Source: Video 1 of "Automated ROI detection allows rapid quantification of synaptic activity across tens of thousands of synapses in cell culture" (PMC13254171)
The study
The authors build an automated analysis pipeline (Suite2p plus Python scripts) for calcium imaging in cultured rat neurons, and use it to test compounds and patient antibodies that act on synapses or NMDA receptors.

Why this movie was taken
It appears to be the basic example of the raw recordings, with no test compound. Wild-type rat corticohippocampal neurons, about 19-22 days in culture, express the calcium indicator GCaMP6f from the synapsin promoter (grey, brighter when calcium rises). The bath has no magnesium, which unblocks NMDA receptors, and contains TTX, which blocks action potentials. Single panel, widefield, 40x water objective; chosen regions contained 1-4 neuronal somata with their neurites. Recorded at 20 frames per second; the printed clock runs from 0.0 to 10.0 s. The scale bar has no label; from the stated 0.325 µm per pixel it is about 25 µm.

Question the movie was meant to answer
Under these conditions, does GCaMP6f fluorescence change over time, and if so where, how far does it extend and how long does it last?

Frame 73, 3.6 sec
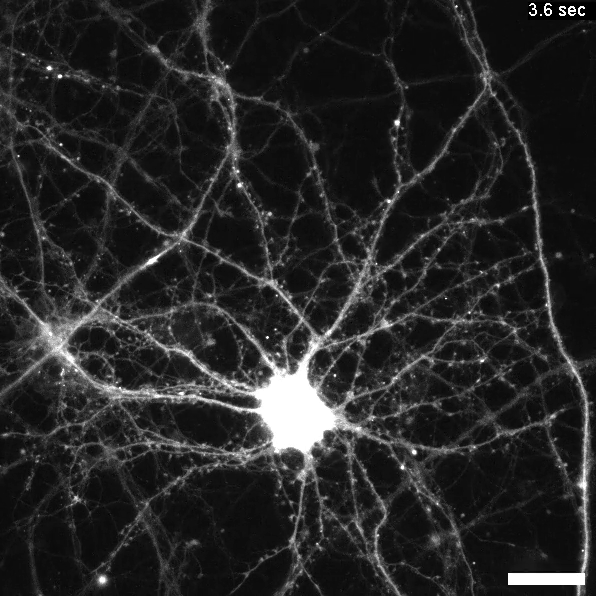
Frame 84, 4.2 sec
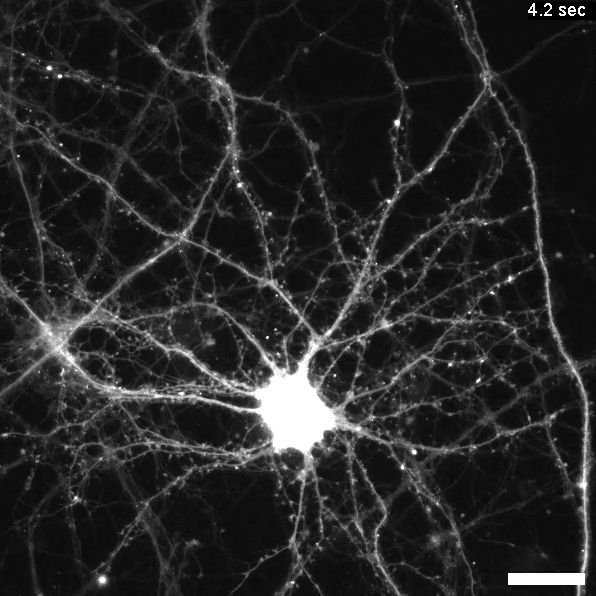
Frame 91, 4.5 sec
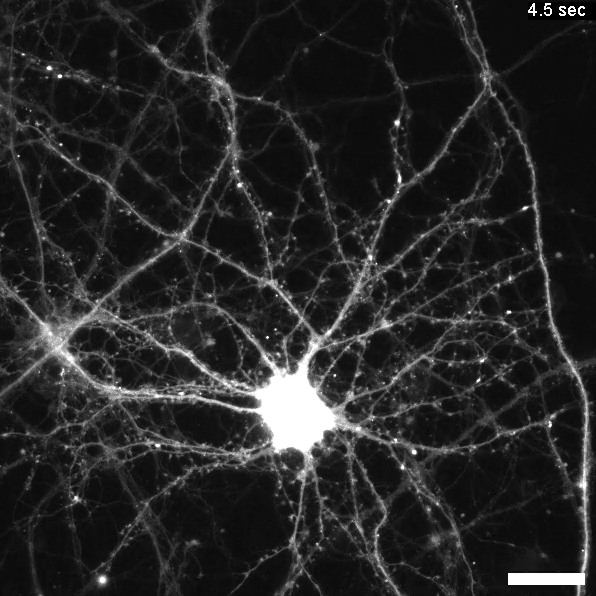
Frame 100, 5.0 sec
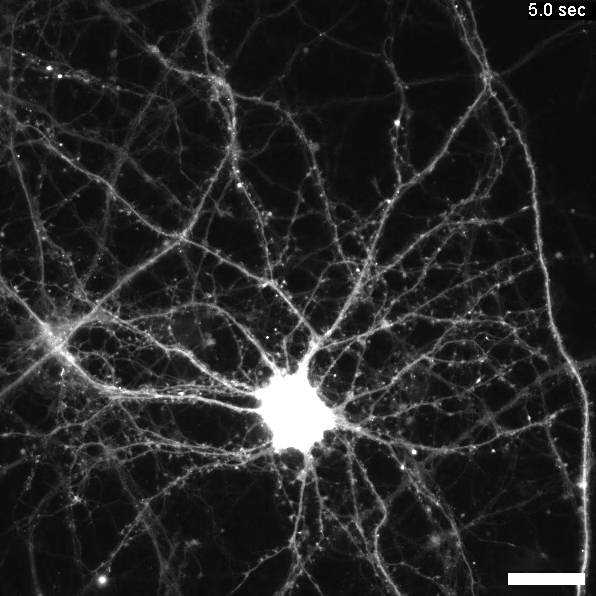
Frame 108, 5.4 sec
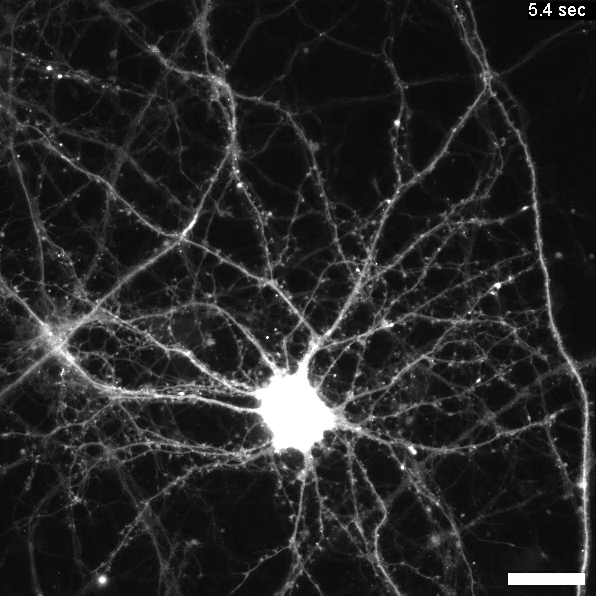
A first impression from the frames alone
A second class of event: slow, 4–6 µm shaft loads in a few fixed patches of one smooth dendrite, possibly store release. Seen: this dendrite loads as shaft streaks at about 2.8–4.5, 5.0–5.9 and 9.1–10.0 s. The patches are discrete: one high on the process (frame 103), one lower (frame 63), one just above the branch point (frames 108, 188, 194, 200) and one about 10 µm beyond it (frames 73–84). By eye they lie roughly 15–20 µm apart, with steady shaft between. The 3.5–4.5 s load declines in place over about 0.7 s, while most small sites halve in about 0.2 s. Established knowledge: spontaneous, spike-independent local calcium release from internal stores, often near branch points, has been described in pyramidal-cell dendrites. Inference: these streaks may be store puffs, or puffs triggered by NMDA-receptor calcium, and not ordinary miniature synaptic events. An automated counter would then pool two mechanisms, and a few events left after NMDA-receptor block could belong to this class. Clustered shaft synapses remain an alternative.

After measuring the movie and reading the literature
Long calcium streaks in one smooth dendrite
One smooth dendrite shows brief calcium flashes about 3 to 6 micrometres long at five fixed spots; they are real, but the source paper already describes, draws and drug-tests this class of event, and most such sites fall silent when NMDA receptors are blocked.

The mechanism cannot be tested on this dendrite: there is no APV, store block or synaptic stain here. What can be tested is whether the streaks exist, whether they form a class, and whether they are known.

They exist. A kymograph shows seven peaks at five fixed patches of one process, with quiet shaft between. Drift, repeated frames and bleaching are excluded. The first reader's account needs trimming: five patches, not four, spaced 5 to 20 µm apart. Three of the five are only 3-4 µm wide and fade in 0.2-0.3 s, barely slower than the field median of 0.20 s. Only the two flanking the crossing are long (4.5-6 µm) and slow, 0.35 and 0.40 s once clipped pixels are left out. Half-width grows in five of seven peaks and not in the other two.

A separate slow class is not supported. Among 241 bright events length and decay correlate weakly (rho 0.21); 16 events of 3 µm or more decay like the rest (0.225 v 0.20 s, p=0.17), though the four of 4 µm or more are slower (0.325 s, p=0.04). Defined by shape, 12 bright streaks have a median of 0.25 s against 0.20 s for 228 others. What does stand out is place: six of six bright detections on this process are streaks, against 6 of 228 elsewhere. The process was picked for its streaks, and a second neurite runs beside its upper part, so this is a description of one case.

Video_2 has similar streaks, but few: 1, 7 and 0 by strict measure at baseline, PDBu and PDBu+APV. Total detections fall from 467 to 3 with APV. Ten seconds is too short for a verdict on streaks. The paper supplies it: over 27 regions PDBu raises dendritic-event frequency 2.22-fold and APV silences about 82% of sites. Surviving sites keep their frequency and lose amplitude, so the authors suspect other calcium sources and suggest store experiments.

The paper also defines the class, excludes oblong regions from its synaptic counts, and colours this same dendrite orange in Figure 1C. Figures 3 and 4 and the published correction add nothing.

Most likely these are spontaneous-release, NMDA-receptor events reaching the shaft of a spine-poor dendrite; this is inference. Store amplification is documented in physiological magnesium, but zero-magnesium transients survive ryanodine and spine amplitudes ignore store blockers. It remains open for shaft streaks. The finding is real, mostly ordinary, and in the source paper.

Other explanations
1. NMDA-receptor calcium amplified by store release: about 15%. For: dantrolene and ryanodine reduce spontaneous NMDA-dependent transients in physiological Mg2+ (PMC4534843). Against: in zero Mg2+ transients were still measured after ryanodine there, and ryanodine plus thapsigargin and other blockers left spine amplitudes unchanged (PMC6541874). Spines, not shaft streaks; untested here.
2. Pure store puffs independent of NMDA receptors: about 3%. For: fixed patches, one 6-7 µm above and one 10 µm below the crossing, and these are the two slow ones. Against: class-level APV and PDBu results; three of five patches lie 19-43 µm from the crossing.
3. Local NMDA plateau/upstate or voltage-gated channels: about 5%. For: flat top at frames 183-190; authors raise upstates. Against: display clipping contributes to it.
4. Artefact: about 2%. Against: a check and separate timing per patch. Clipping stretches, but does not create, events.
5. Two touching neurites: above about 25 µm a second process runs alongside, so the patches at 15.5 and 20 µm could belong to different neurites. Affects 'one dendrite', not the events.

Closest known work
Nearest: PMC13254171, the source (opened): same class, same field, same dendrite coloured. Left as new: only patch spacing and the count by dendrite (6 of 6 v 6 of 228).
PMC4534843 Reese & Kavalali 2015 (opened, passages): spontaneous NMDA-dependent dendritic transients reduced by ryanodine or dantrolene; mean decay 0.86 s, median 0.47 s; differs in Mg2+ and dye, and transients survive ryanodine in zero Mg2+.
PMC6541874 Metzbower 2019 (opened, passages): GCaMP6f, TTX, 0 Mg2+; spine-confined events, amplitude unchanged by store blockers, eliminated by APV; not shaft streaks.
PMC4542315 Andreae & Burrone 2015 (opened, passages): localized dendritic events at 4-5 days, reduced by APV with an APV-resistant residue; younger and slower (decay about 3.6 s).
PMC9371948 Dean 2022 (opened, passages): same assay with store and L-type blockers, spines.
PMC4593176 (search abstract only): shaft glutamate synapses in dopamine neurons.
Papers on spontaneous store release in pyramidal dendrites were searched for and not found in the open set.

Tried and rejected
Gaussian mixtures on log length and decay favour more than one component. This is formally for two classes, but decay is in 0.05 s steps, lengths include clipped halos, and a skewed single distribution would do the same; not counted either way.
All 780 detections give no length-decay correlation (rho 0.05), but include dim regions up to 35 µm.
Streaks by shape: median half-decay 0.25 s (n=12) v 0.20 s (n=228) at >=40 grey levels, and 0.15 v 0.15 s at >=15: no slow class.
The first Video_2 length measure found no streak >=3.5 µm at baseline although one is obvious; the redone measure is also insensitive (1, 7, 0), so I rely on the paper's 3-minute counts. Box peaks at four visible streak sites are 1.1-2.1 grey levels in APV v 7.0-16.1 at the streak.
Propagation between patches (frames 58, 62, 72 run down the process): shaft between stays steady and the order differs at 5 s, so coincidence is likelier.

